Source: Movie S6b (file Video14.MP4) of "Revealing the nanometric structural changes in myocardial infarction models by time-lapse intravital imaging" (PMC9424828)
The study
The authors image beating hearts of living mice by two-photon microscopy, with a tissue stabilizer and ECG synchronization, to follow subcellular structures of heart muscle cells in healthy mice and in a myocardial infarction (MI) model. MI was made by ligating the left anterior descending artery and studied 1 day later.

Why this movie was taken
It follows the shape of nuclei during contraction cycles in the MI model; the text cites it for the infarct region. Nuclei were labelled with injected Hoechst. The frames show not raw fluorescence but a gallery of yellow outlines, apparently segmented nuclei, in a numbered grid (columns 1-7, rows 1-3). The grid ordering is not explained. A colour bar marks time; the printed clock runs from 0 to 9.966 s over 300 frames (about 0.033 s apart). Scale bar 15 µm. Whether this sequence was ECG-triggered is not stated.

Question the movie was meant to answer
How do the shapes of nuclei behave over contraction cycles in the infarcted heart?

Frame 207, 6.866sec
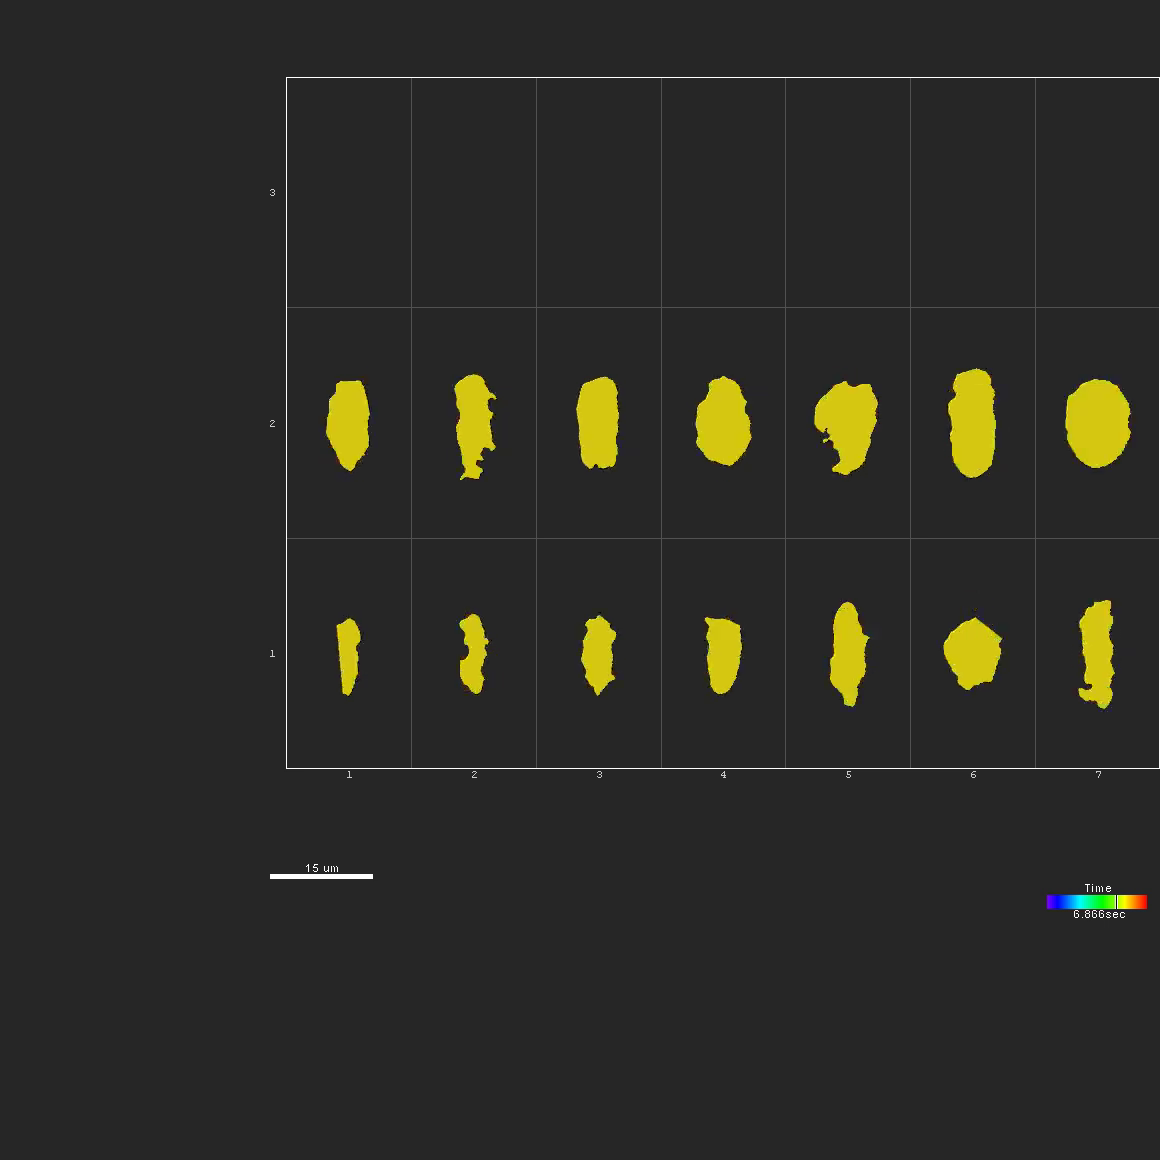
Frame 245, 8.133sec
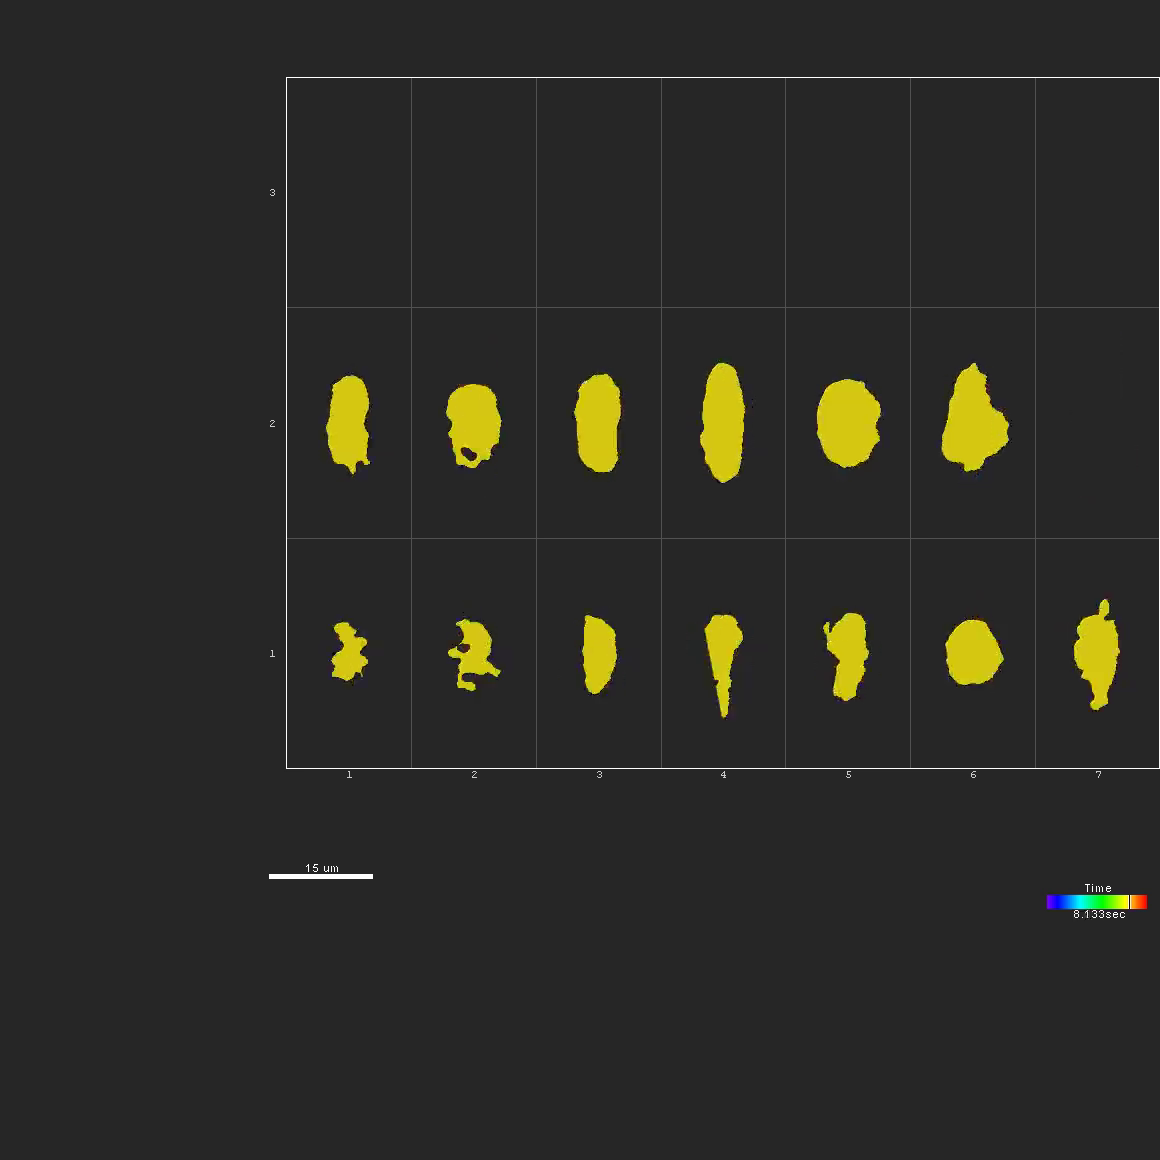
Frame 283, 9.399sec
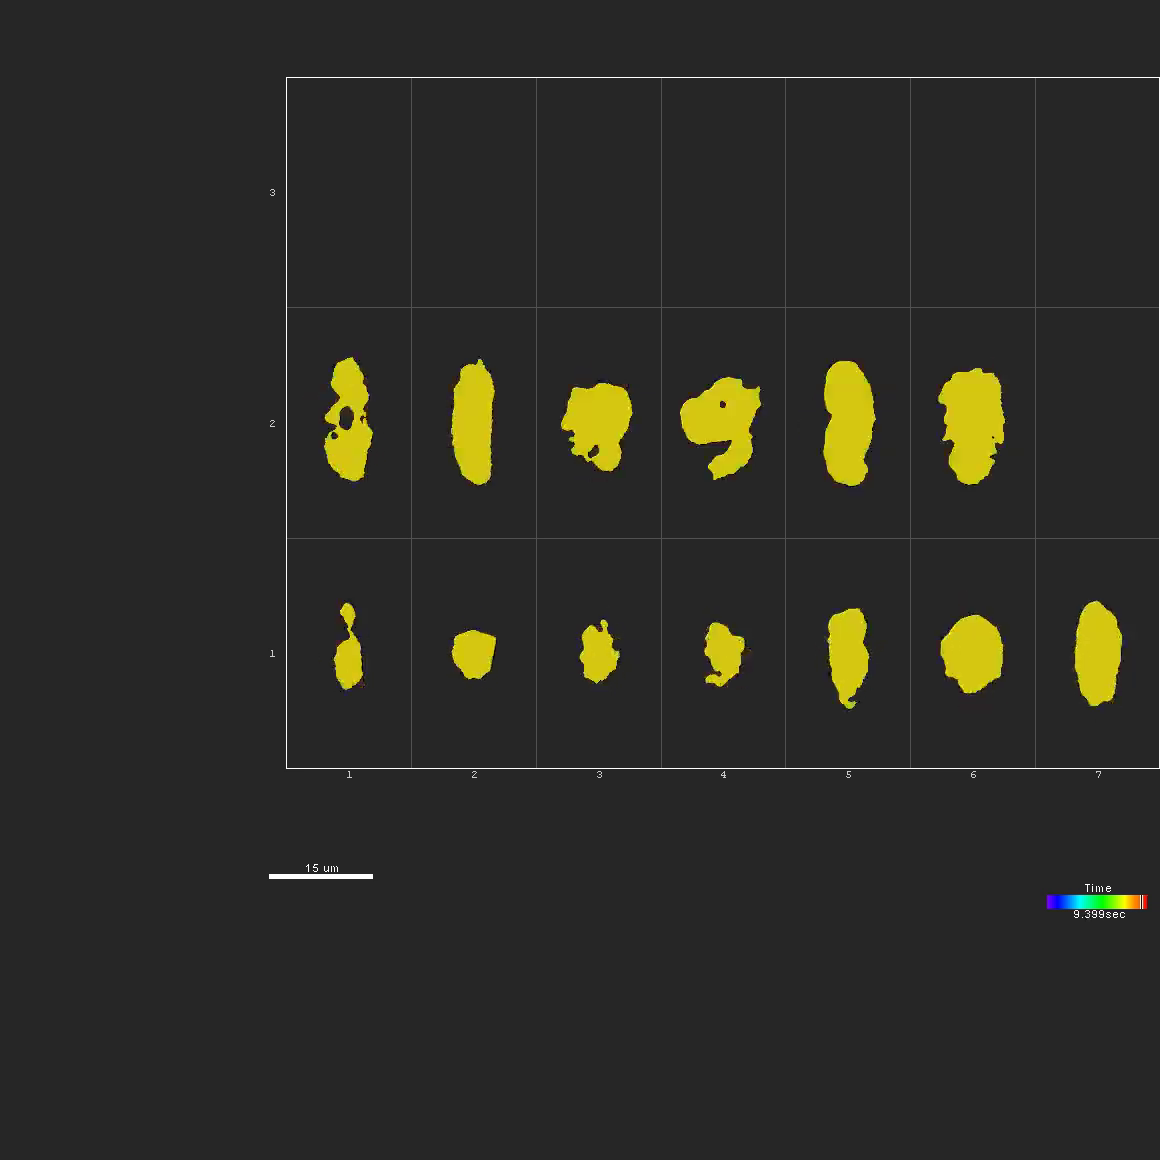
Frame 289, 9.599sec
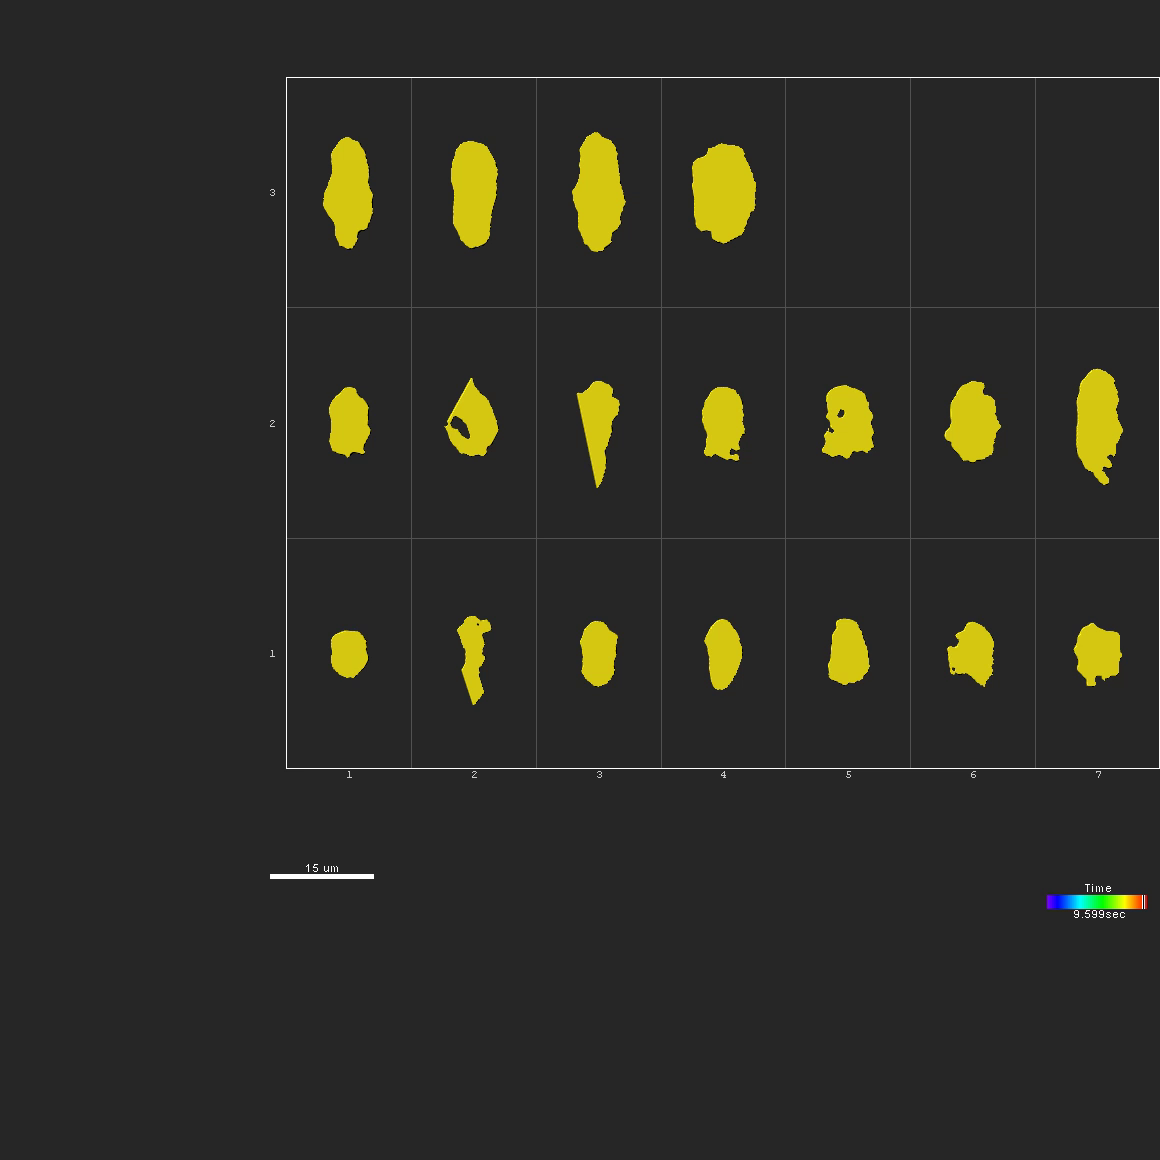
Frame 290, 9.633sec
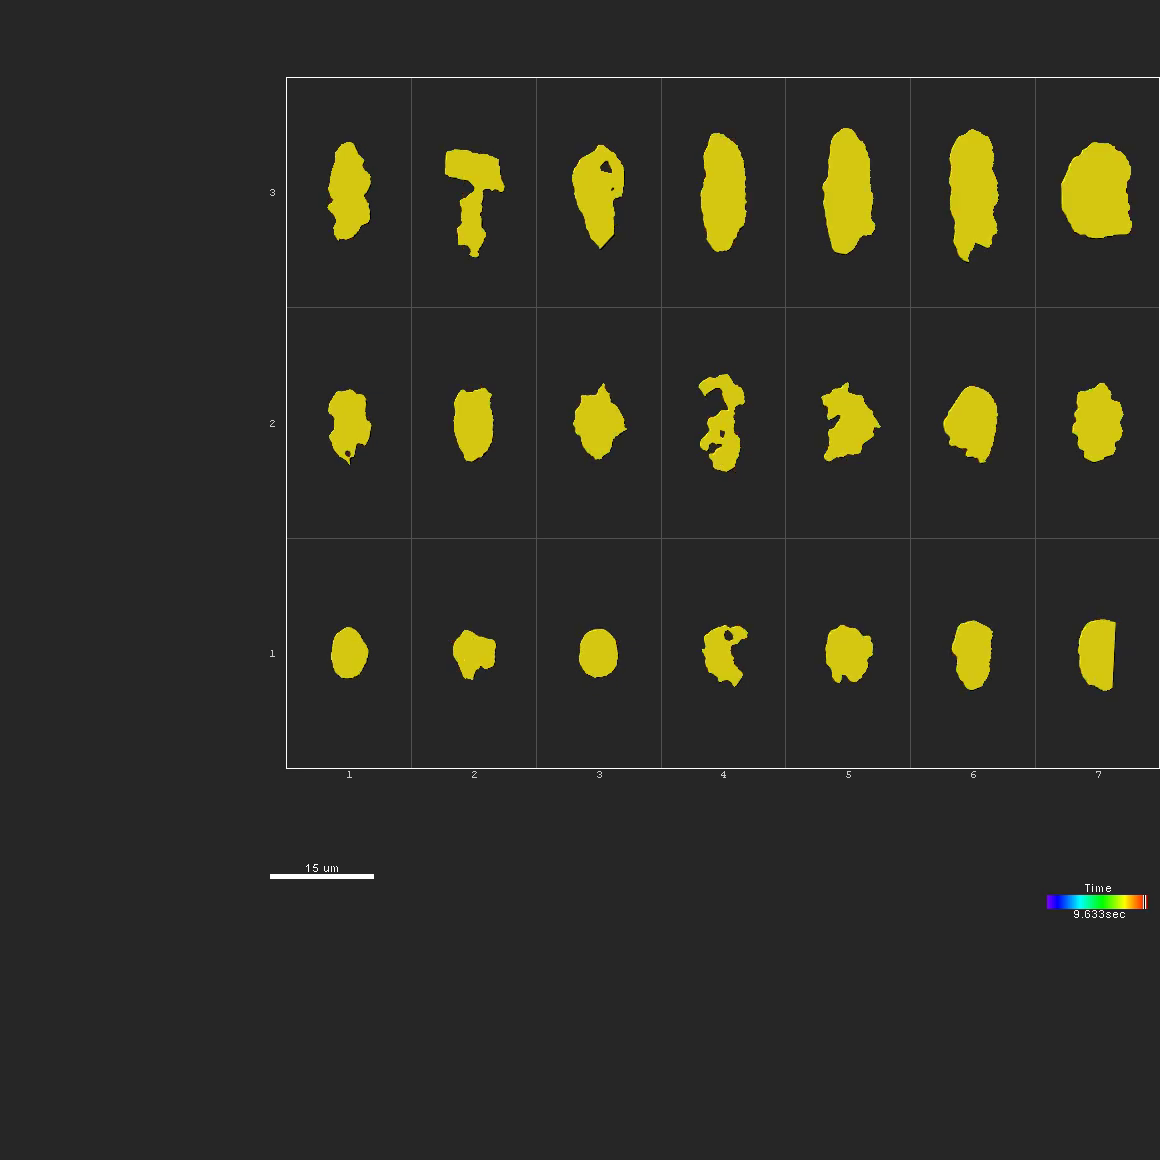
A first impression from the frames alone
Beat-timed lengthening seems to change from every beat to every second beat, which could be mechanical alternans. Seen: by the notes' timings, very long profiles come at 6.23, 6.40, 6.57, 6.73, 6.90 and 7.07 s, nearly every 0.167 s. They then come at 7.40, 7.73 and 8.07 s, and giant perforated masses follow at 8.37 and 8.70 s. The spacing has doubled to about 0.33 s. The contact sheets agree where they sample this: a long profile at frame 223 (about 7.40 s), none at 231 or 240. The notes treated missing beats as a detection limit, but a run of about five doubled intervals is more orderly than that. Established: strong and weak beats can alternate in failing or ischaemic hearts. Inference: surviving muscle may be pulling on the infarct harder on every second beat. A true 3 Hz drive, a beat between ventilation and heart rate, or chance detection in a short run could give the same pattern. An extra long profile at 8.23 s does not fit strict alternation.

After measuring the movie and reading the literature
Every-second-beat stretching is patchy and its cause unknown
In one movie of outlined nuclei from an infarcted mouse heart, a very long outline appears on 14 of 21 late 0.167-second cycles but does not reliably alternate, while average nuclear elongation does show a two-cycle rhythm whose cause, heart, ventilator or outlining, cannot be settled without the raw images and an ECG.

The question is whether an infarcted heart changed, about 7 s into this recording, from deforming nuclei on every beat to every second beat. The deciding tests (raw-frame displacement, ECG, ventilator trace) cannot be run on a gallery of outlines, so cause is untested.

The timings are largely right. One profile about half as long again as its neighbours appears on 14 of 21 cycles between frames 188 and 288, always in the same 5-frame phase. All six cycles from 188 to 213 have it; then 223, 233 and 243 have it while 218, 228 and 238 do not. That order soon fails: 248 has one, and the masses at 252 and 262 are different objects, one frame off phase. From 213 to 288 the long shape is on 6 of 8 cycles of one parity and 3 of 8 of the other (p=0.31). Length alternation is p=0.04 in the chosen window but 0.24 after scanning and 0.22 overall, although the test readily detects injected alternation of 15-20 px.

One measure does alternate. Mean elongation dips in 8 of 9 ten-frame slots from 202 to 282. Corrected for eight measures p is 0.02, and similar or smaller for four of five bin placements, but 0.26 for the fifth. It is absent in the first 36 cycles and starts before the claimed switch.

What the long shape is remains open. On skipped cycles there is about one extra ordinary elongated body, as if one object switches form. Object count does not fall when it is long, so fusion of two counted nuclei is not supported; a fragment, smear or real stretch is possible. Total area rises equally on long and skipped cycles, which does not suggest a weaker skipped beat.

The first 4 s and companion movie S6a are dominated by 2 Hz, matching 120 breaths per minute in the supplement. I infer that heart and ventilator together carry tissue through a thin focal plane and that segmentation gains or loses an appended part (about 45%). Ventilation alone cannot make a ten-frame rhythm, so alternans or bigeminy (25%) and a 3 Hz heart (12%) stay open; the authors did image slow hearts.

The rhythm repeats in 0 of 4 other movies. The paper does not discuss it in the text read, and its figures average over beats. The nearest opened work is electrical alternans in ischaemic rabbit heart with contraction stopped.

Verdict: timings partly confirmed; lasting alternation of length and the switch unsupported; a two-cycle elongation rhythm in one recording unexplained.

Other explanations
1. Mechanical alternans, or bigeminy, which cannot be separated here (about 25%). For: elongation alternation, corrected p=0.02, 8 of 9 trough slots, absent in healthy S5c. Against: long profile 6/8 versus 3/8; equal area rise on long and skipped cycles; one bin placement fails (p=0.26); not in S6a; parity slip at 187-202; one recording only.
2. True heart rate of 3 Hz with two focal crossings per beat (about 12%). For: the paper studied 60-420 bpm, including 180, and Fig 1B shows an R-R of roughly 235 ms, so slow hearts occurred. Against: its MI ECG example has R-R about 130 ms, though not from this recording.
3. Chance, or changing mix of objects (about 15%). For: eight measures, several windows; elongation weakens to p=0.03 as a median. Against: correction for measures.
4. Spliced or ECG-triggered frames (about 3%). For: exact 5-frame lock over 100 frames, abrupt content changes near 121-125 and 289-290. Against: continuous 30 Hz clock matching the stated resonant rate, no duplicates.

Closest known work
Nearest opened: PMC4357036 (passages): action-potential alternans in acutely ischaemic rabbit heart, linked to 2:1 block. Same: every-second-beat behaviour in ischaemic ventricle. Differs: electrical, ex vivo, paced, contraction stopped, minutes after occlusion. Left as new, only if real: a two-cycle rhythm in nuclear shape in a beating mouse heart one day after infarction.
PMC6450465 (passages): calcium-driven alternans in healed rat infarct border zone, blebbistatin, no mechanics.
PMC6207786 (passages): two-photon imaging of beating rat heart after ischaemia-reperfusion; no hit for alternans.
PMC4428079 (passages): cardiac and ventilator motion add in cardiac microscopy and call for double gating; supports the motion explanation.
PMC2778180 (abstract only): pulsus alternans in a patient with recent anterior infarct.

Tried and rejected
Switch at 7.1 s: rejected, elongation troughs start by 202. Fusion of two counted nuclei: not supported, count +0.21 on long cycles. Weak skipped beat seen as smaller area rise: not found, 1.10x against 1.14x. Ventilation as sole cause: 15-frame breaths do not give 10-frame gaps. Object count as readout: 3 Hz by frame shuffle but not by cycle shuffle (p=0.61). Total area: p=0.14 at the default binning, 0.01-0.14 across placements, uncorrected. S6a treated as the same recording: no stable frame-to-frame relation. Tracking the long object: impossible, because the gallery sorts by area, rotates objects and gives no positions. One earlier draft statement, that the shape nearly always lasts one frame, was wrong: it is 8 of 14.

